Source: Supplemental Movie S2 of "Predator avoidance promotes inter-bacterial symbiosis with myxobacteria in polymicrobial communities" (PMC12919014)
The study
The authors isolated from soil around tree roots mixed swarms of a predatory myxobacterium (Archangium) and a companion bacterium (Microvirga) that could not be separated. They study the partners' genomes and film contacts between predator and possible prey cells.

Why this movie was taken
The consortium WIMLSP2 was mixed 1:1 by volume with E. coli DH5α expressing mCherry, and spotted on a TPM 1% agar pad with calcium chloride. E. coli is red. The consortium is unlabelled and appears dark: Archangium are long rods; Microvirga are described elsewhere in the paper as small rods. White arrowheads were added by the authors. Single panel, 60x oil objective, one frame every 20 s, stated as two hours (290 frames in this file would be about 97 min; no clock printed). Scale bar 10 µm.

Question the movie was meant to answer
What happens to E. coli cells, and how often, after an Archangium cell touches them?

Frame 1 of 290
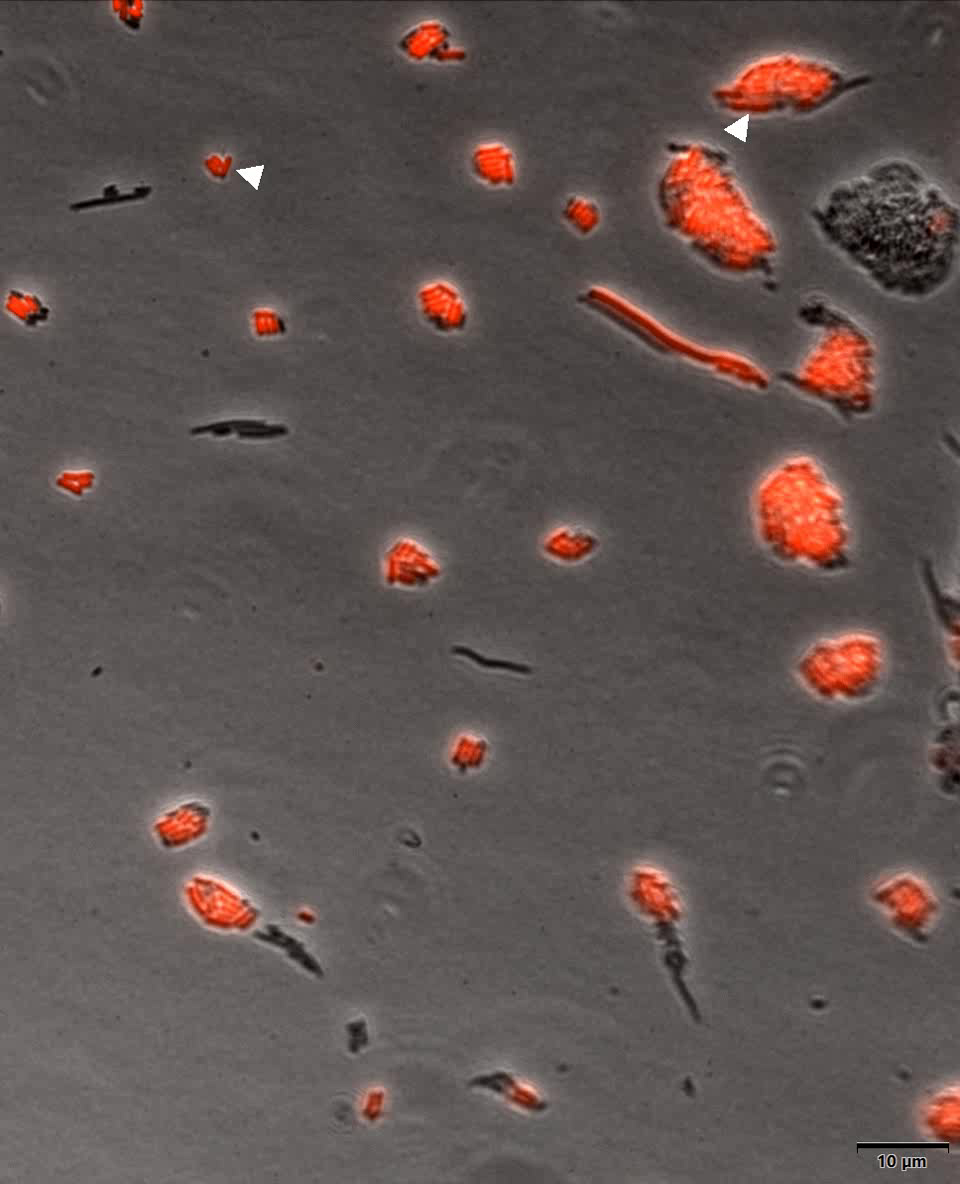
This is a predator-prey mixture on starvation agar. *E. coli* carries mCherry in its cytoplasm, so a cell stays bright while its envelope holds the protein in; abrupt loss would suggest lysis. *Archangium* is unlabelled and visible only by phase contrast. Myxobacteria generally glide over surfaces, and in *Myxococcus xanthus*, the best-studied relative, killing requires direct contact: Tad-like and type III-like machinery acts at the contact site, and enzymes help digest the prey. Whether *Archangium* uses equivalent machinery is unknown from this movie. The test is whether touched *E. coli* lose mCherry, how soon and how often, compared with untouched neighbours.

At the start, most *E. coli* sit in compact microcolonies and keep strong mCherry, so these cells are largely intact. One filament, about 20 µm long, has probably failed to divide. Slender dark rods roughly 9 µm long, probably *Archangium*, lie alone or with short dark cells, and dark cells already touch several microcolonies and flank the filament. Contact therefore predates filming for some prey, while others remain isolated and serve as internal comparisons. The short dark cells could be *Microvirga* or *E. coli* that have already lost mCherry. The large, mostly dark aggregate with a weak mCherry patch is equally ambiguous. Motility cannot be judged yet.

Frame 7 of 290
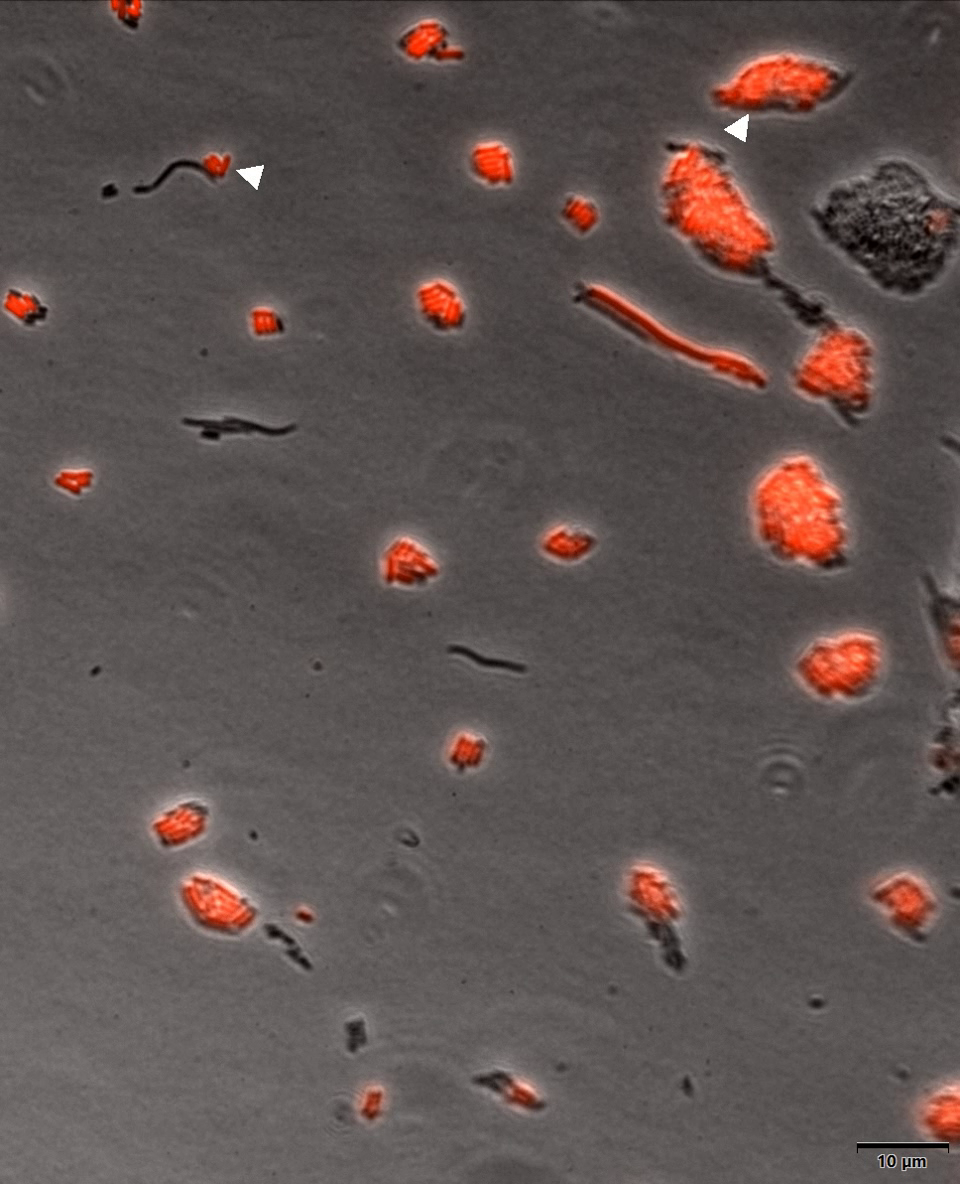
*Archangium* is gliding and has just made a new prey contact, which lets us time an encounter from its start. Over these two minutes the lone rod near the arrowed *E. coli* group left a short dark cell behind, bent as it advanced several micrometres, and met the group with its leading pole about 80–100 s in. The group's mCherry area is about three times that of a lone *E. coli*, so it probably holds three cells. All still hold mCherry, so the first 20–40 s of contact caused no visible leakage.

Other long rods extend from microcolonies and then draw back, and two neighbouring rods slide past one another. This back-and-forth looks like the polarity reversals of *M. xanthus*, and the active, flexible gliding strengthens the identification as *Archangium*. Rods also bridged two large microcolonies. One solitary rod barely moved, so activity varies.

The short cell left behind did not follow, but that does not settle whether it is *Microvirga* or dead prey. No microcolony, nor the flanked filament, clearly lost mCherry, so touching alone does not kill instantly.

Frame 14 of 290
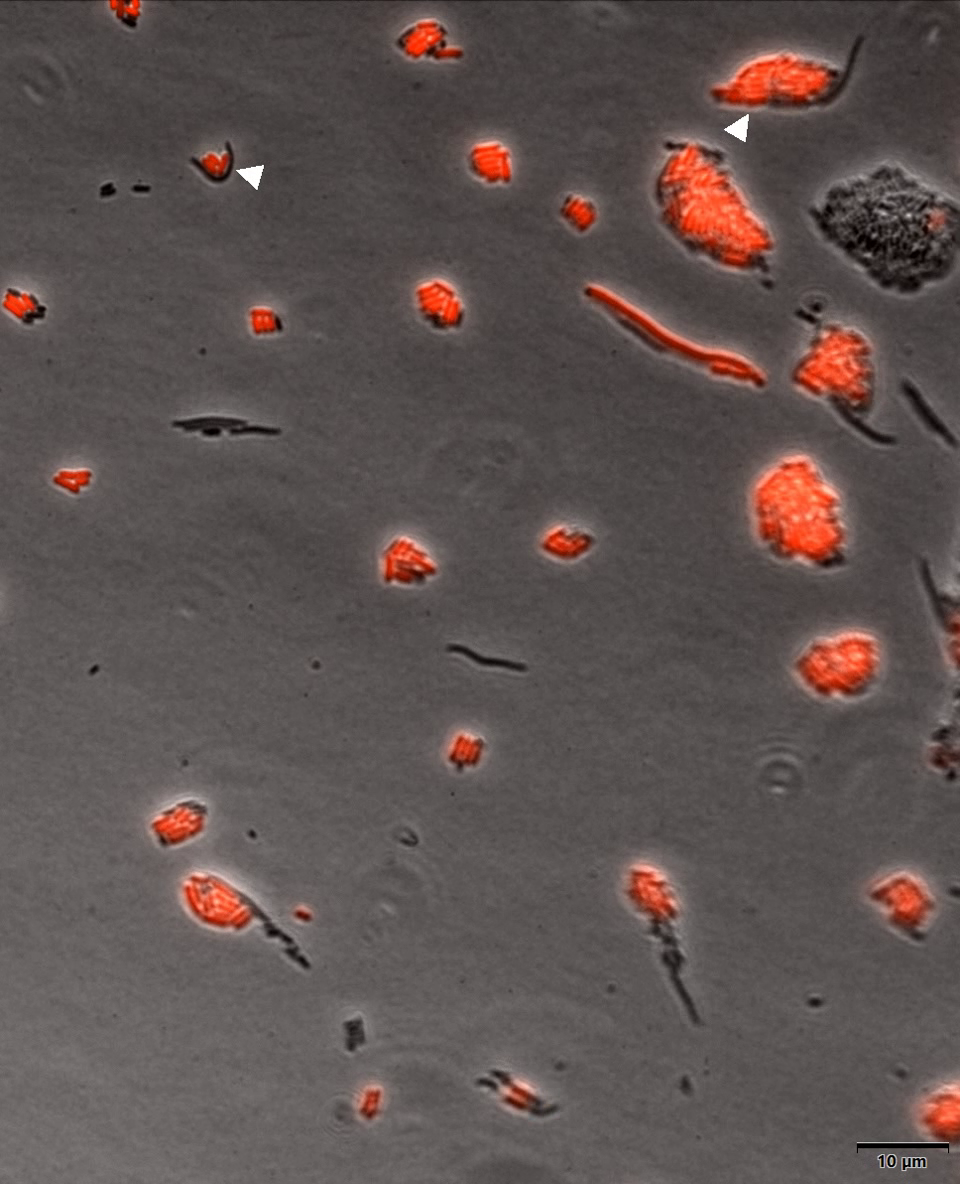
*Archangium* is turning a polar touch into broad contact. Over these 140 s the rod that met the arrowed *E. coli* group glided forward, curved around it and now cradles it in a U. This lays much of its flank on the prey, which probably gives any contact-dependent killing machinery more surface to act on, though the rod may simply be following the obstacle. All the prey, probably three cells, keep their mCherry after roughly 160–180 s of contact, so no gross lysis has occurred; subtler damage would not show.

The rod left a second short dark cell where its tail had appeared to end, so part of its earlier apparent length was probably this separate cell, perhaps *Microvirga* or dead prey.

Elsewhere, the bridge between two microcolonies broke as rods withdrew, and rods emerged from several others, including the arrowed one. The rod beside the filament slid along it, drawing in its protruding tip. None of these prey clearly lost mCherry, so predators are probing or leaving without rapid lysis.

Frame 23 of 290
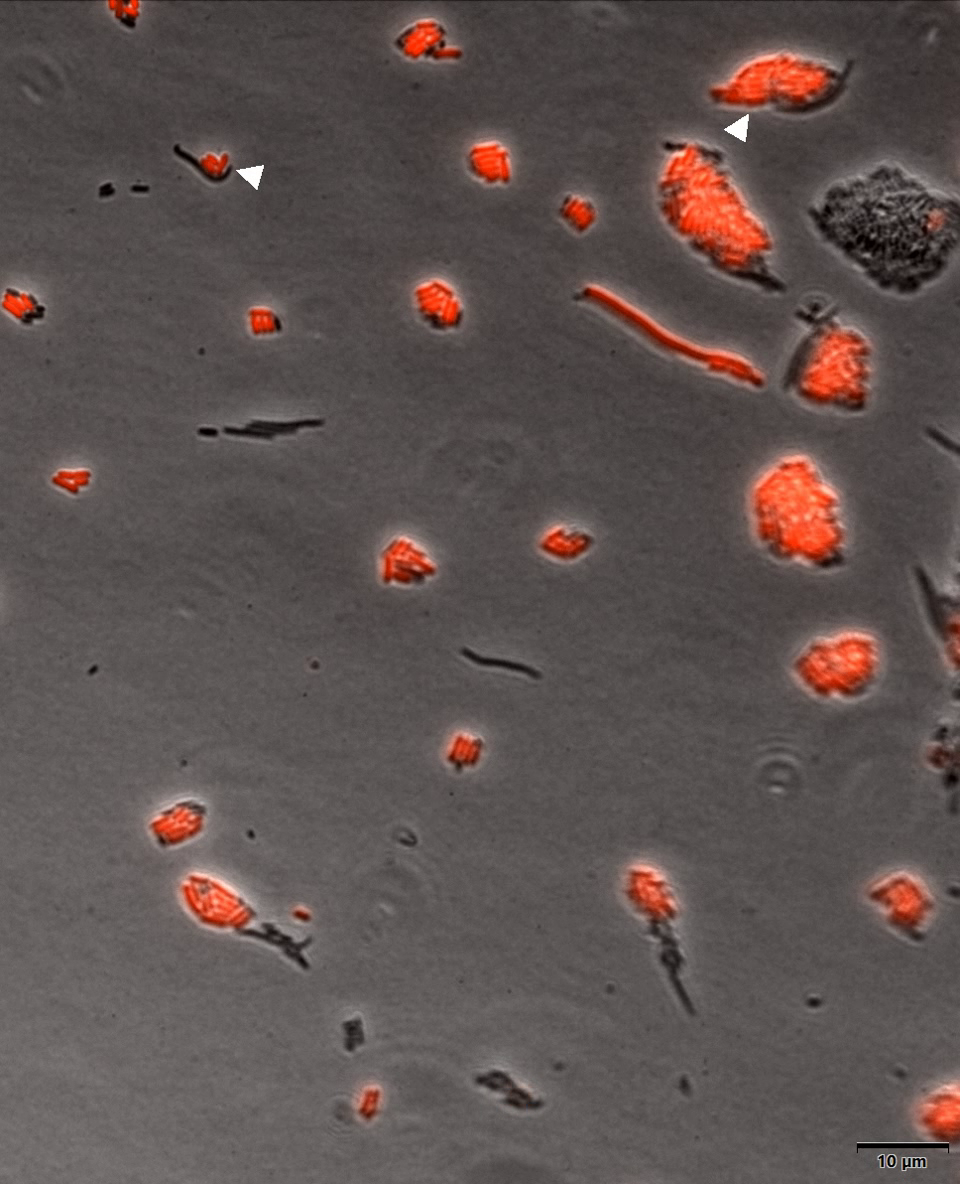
The first clear prey death is in a small group near the lower edge, where the remaining *E. coli* lay between dark cells. These prey still held mCherry at 400 s and had lost it by 440 s, while nearby prey stayed bright. Such an abrupt, local loss fits envelope rupture and leakage rather than bleaching or slow digestion. Dark neighbours touched them beforehand, but contact onset is unknown and *Archangium* is not clearly identifiable there. Dark bodies remain, so some short dark cells could be dead prey.

Contact alone still does not predict death: the arrowed *E. coli* group keeps mCherry in all its cells after roughly 340–360 s, although its predator has slid back from the U into partial contact, its tail trailing away. The filament stays bright after its flanking rod slid toward the near end and a rod end poked out beyond the far tip, and after another rod rounded the adjacent microcolony, touched its near end for about a minute, then withdrew. Killing probably needs sustained engagement or a delayed trigger.

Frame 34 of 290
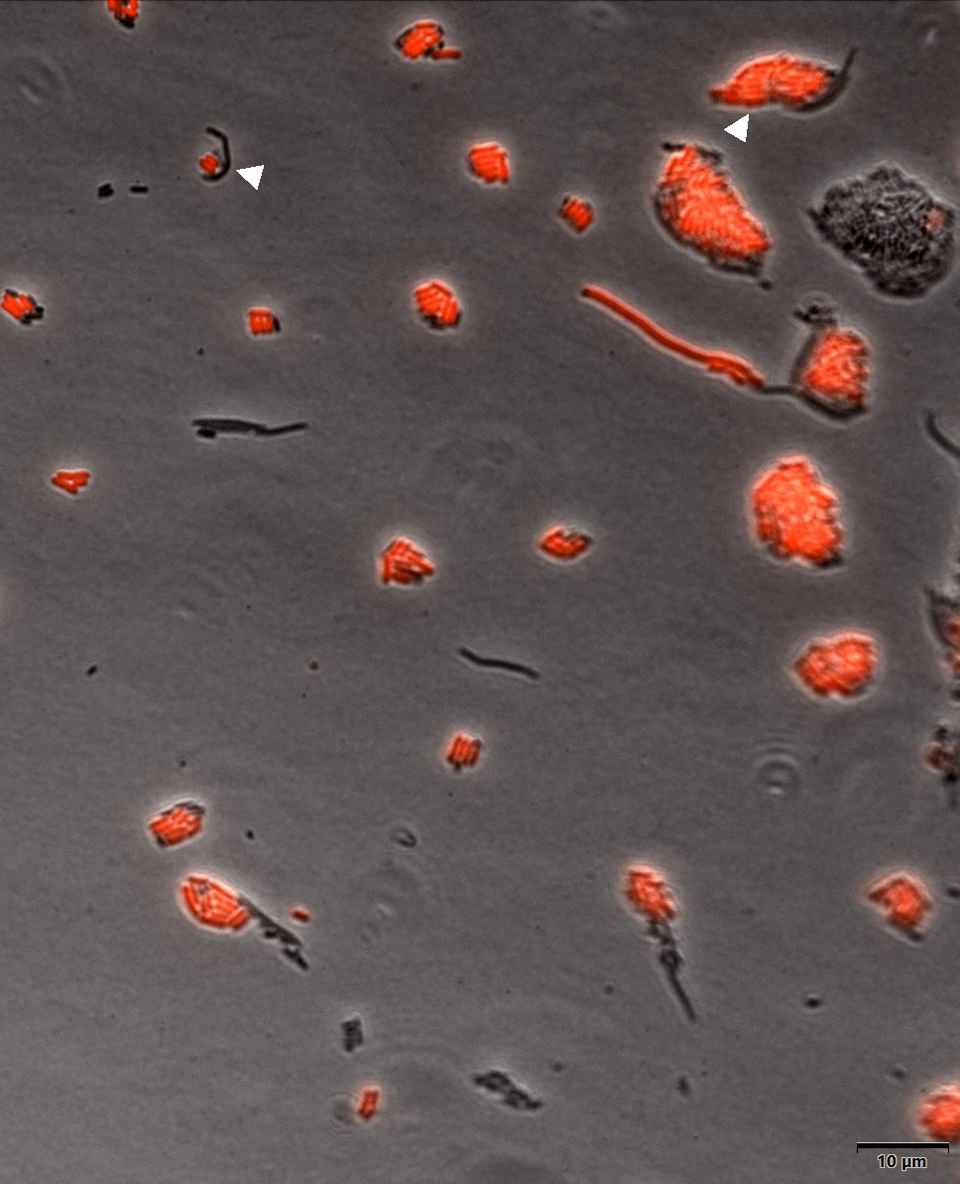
The first timed encounter has now killed one of the arrowed *E. coli*. The outer cell holds mCherry at 480 s and has lost it at 500 s, 380–400 s after *Archangium* first touched the group, while the two cells beside it stay bright. Loss within one 20 s interval, leaving a faint cell-shaped body, means the envelope ruptured rather than that the predator hid it; isolated *E. coli* keep mCherry over the same time. In *M. xanthus*, prey fluorescence likewise stays steady for about 5 min of contact and then vanishes at once (PMC8460266). The delay could reflect gradual wall damage or a late trigger. The rod then swung its free end round the remaining prey, so it stays engaged rather than leaving after one kill.

A second kill is likely at the large microcolony beside the filament's neighbour: one or two *E. coli* on the flank where a rod lay lost mCherry between 460 and 480 s, leaving dark cell-like bodies.

Other contacts show no lysis. Two free rods repeatedly part and rejoin, and the rod at the upper arrowed microcolony pushes out and partly draws back, consistent with reversals. A rod newly bridges the filament and the adjacent microcolony, and the filament keeps its mCherry.

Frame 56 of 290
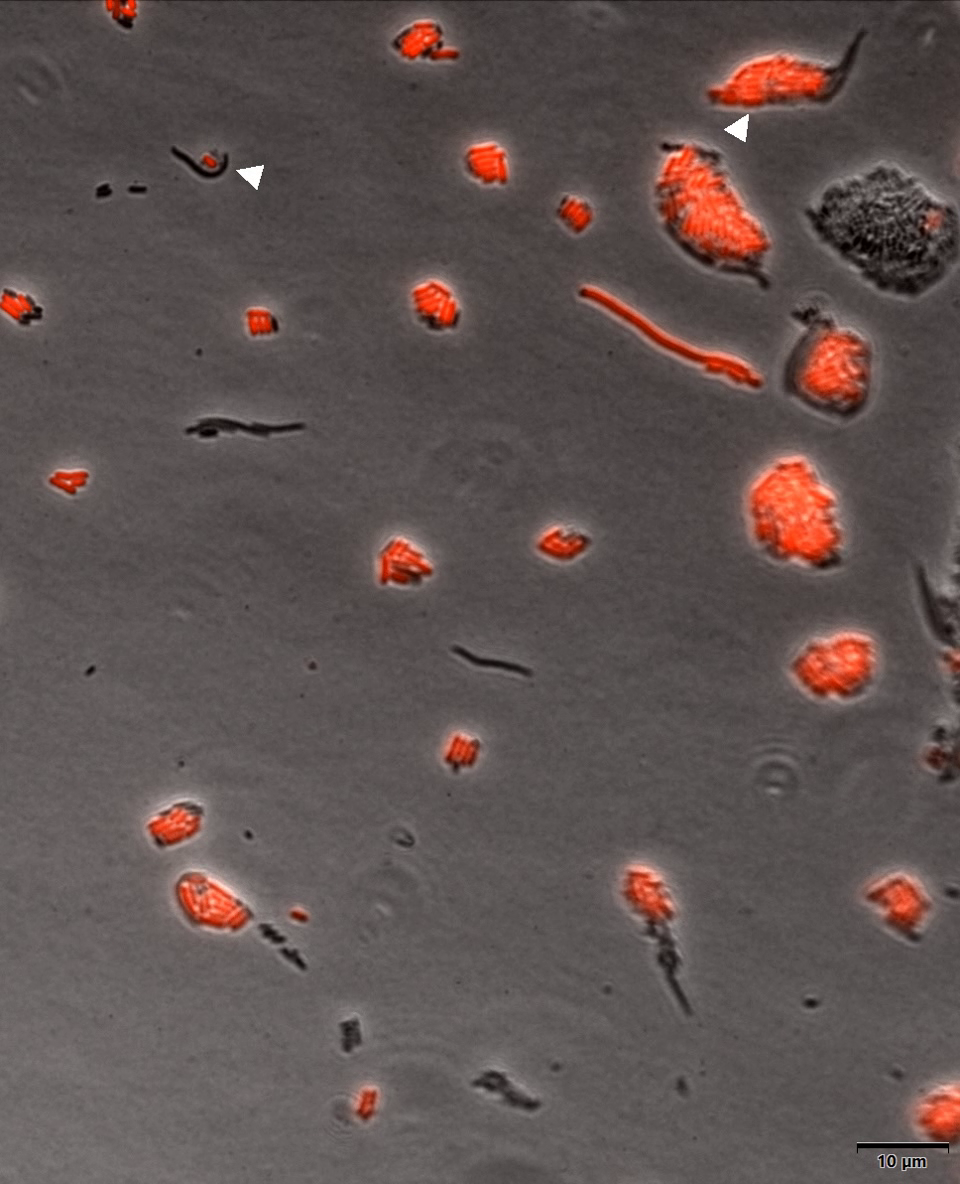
*Archangium* kills again while circling its prey. In the arrowed group a second *E. coli* loses mCherry between 700 and 720 s, 600–620 s after first contact and about 220 s after its sister. The rod keeps swinging its free end and curling under the last cell, which stays bright about 1,000 s after first contact. One predator thus gives delays that differ severalfold among touching prey, perhaps because killing depends on where or how firmly it presses.

Single cells also go dark elsewhere. A prey cell at the field's edge, under a rod, empties between 900 and 940 s and leaves a dark body, and about one cell inside the rod-lined flank of the large microcolony loses mCherry by 1,020 s. These losses are probably lysis, one cell at a time.

The rod bridging to the filament withdraws within 80 s, and rods slip around the adjacent microcolony, poking out on one side, drawing back, and later emerging on another. This fits gliding with reversals along the cluster margin. A similar withdrawal at the lower left microcolony leaves short dark cells behind, so they are not attached to the rod. The two free rods overlap and separate again, and the solitary rod still barely moves. The filament retains mCherry.

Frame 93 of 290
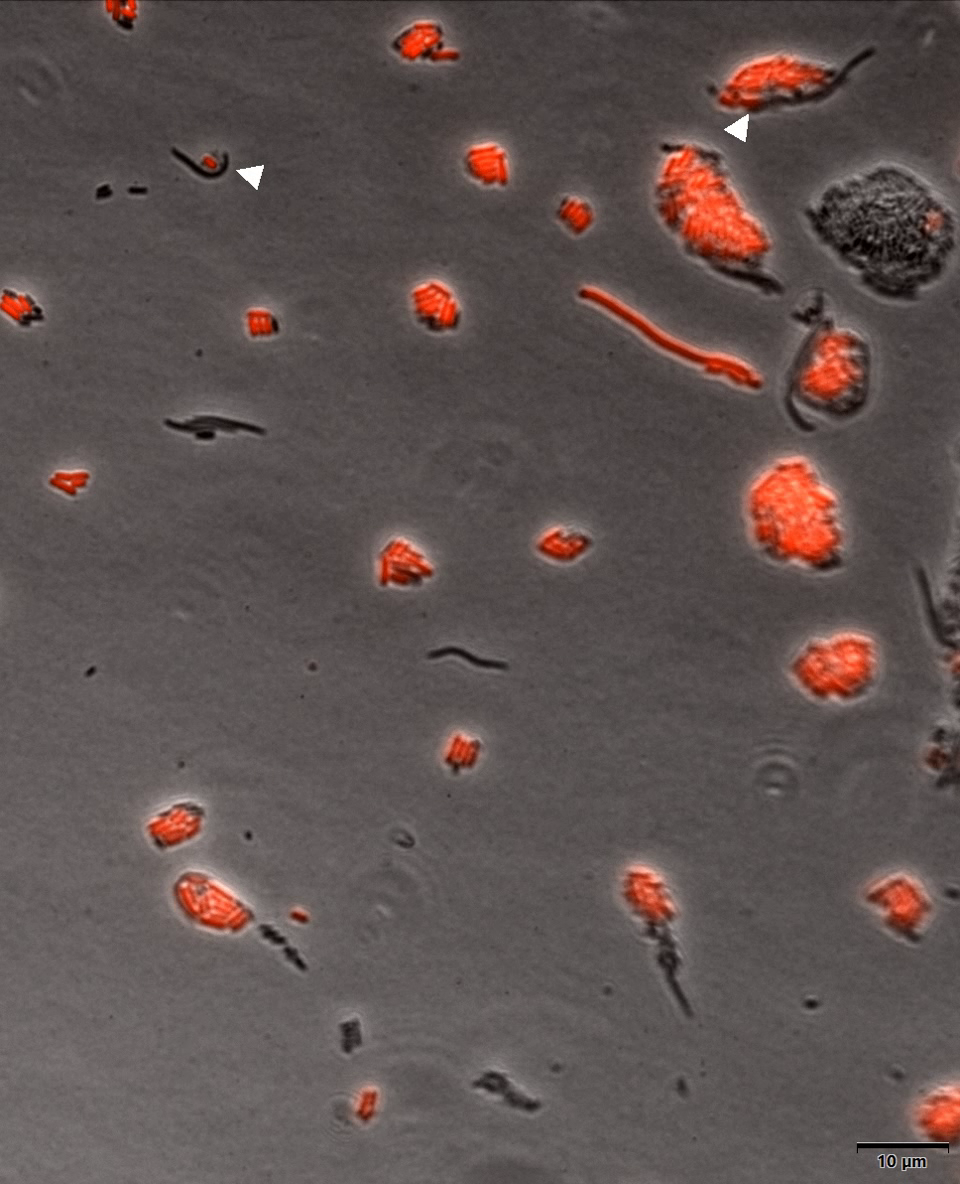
*Archangium* is now killing prey along the rims of the clusters it patrols. At the upper arrowed microcolony, *E. coli* along the lower edge and at one end lose mCherry in steps between 1,120 and 1,240 s, about 12 µm² or five to six cells. The first steps come before a rod slides over the strip, and dark bodies and an empty pale gap stay when it moves off, so this is lysis rather than cover. Rods then shuttle along the emptied strip, poking out at one end and then the other.

The microcolony beside the filament loses prey too, on the side away from the filament: one or two cells between 1,160 and 1,200 s and another by 1,280 s, with granular dark bodies left in place. Rods had lined that rim earlier, so contact came first, but its onset for each cell cannot be timed.

Reversals continue: a rod leaves the lower left microcolony, withdraws and repeats this. The solitary rod, nearly immobile until now, bends and glides about 2–3 µm, mostly late.

The last arrowed *E. coli* keeps mCherry after roughly 1,740 s, despite its predator repeatedly curling around it. The filament also stays bright, so prolonged contact does not ensure lysis.

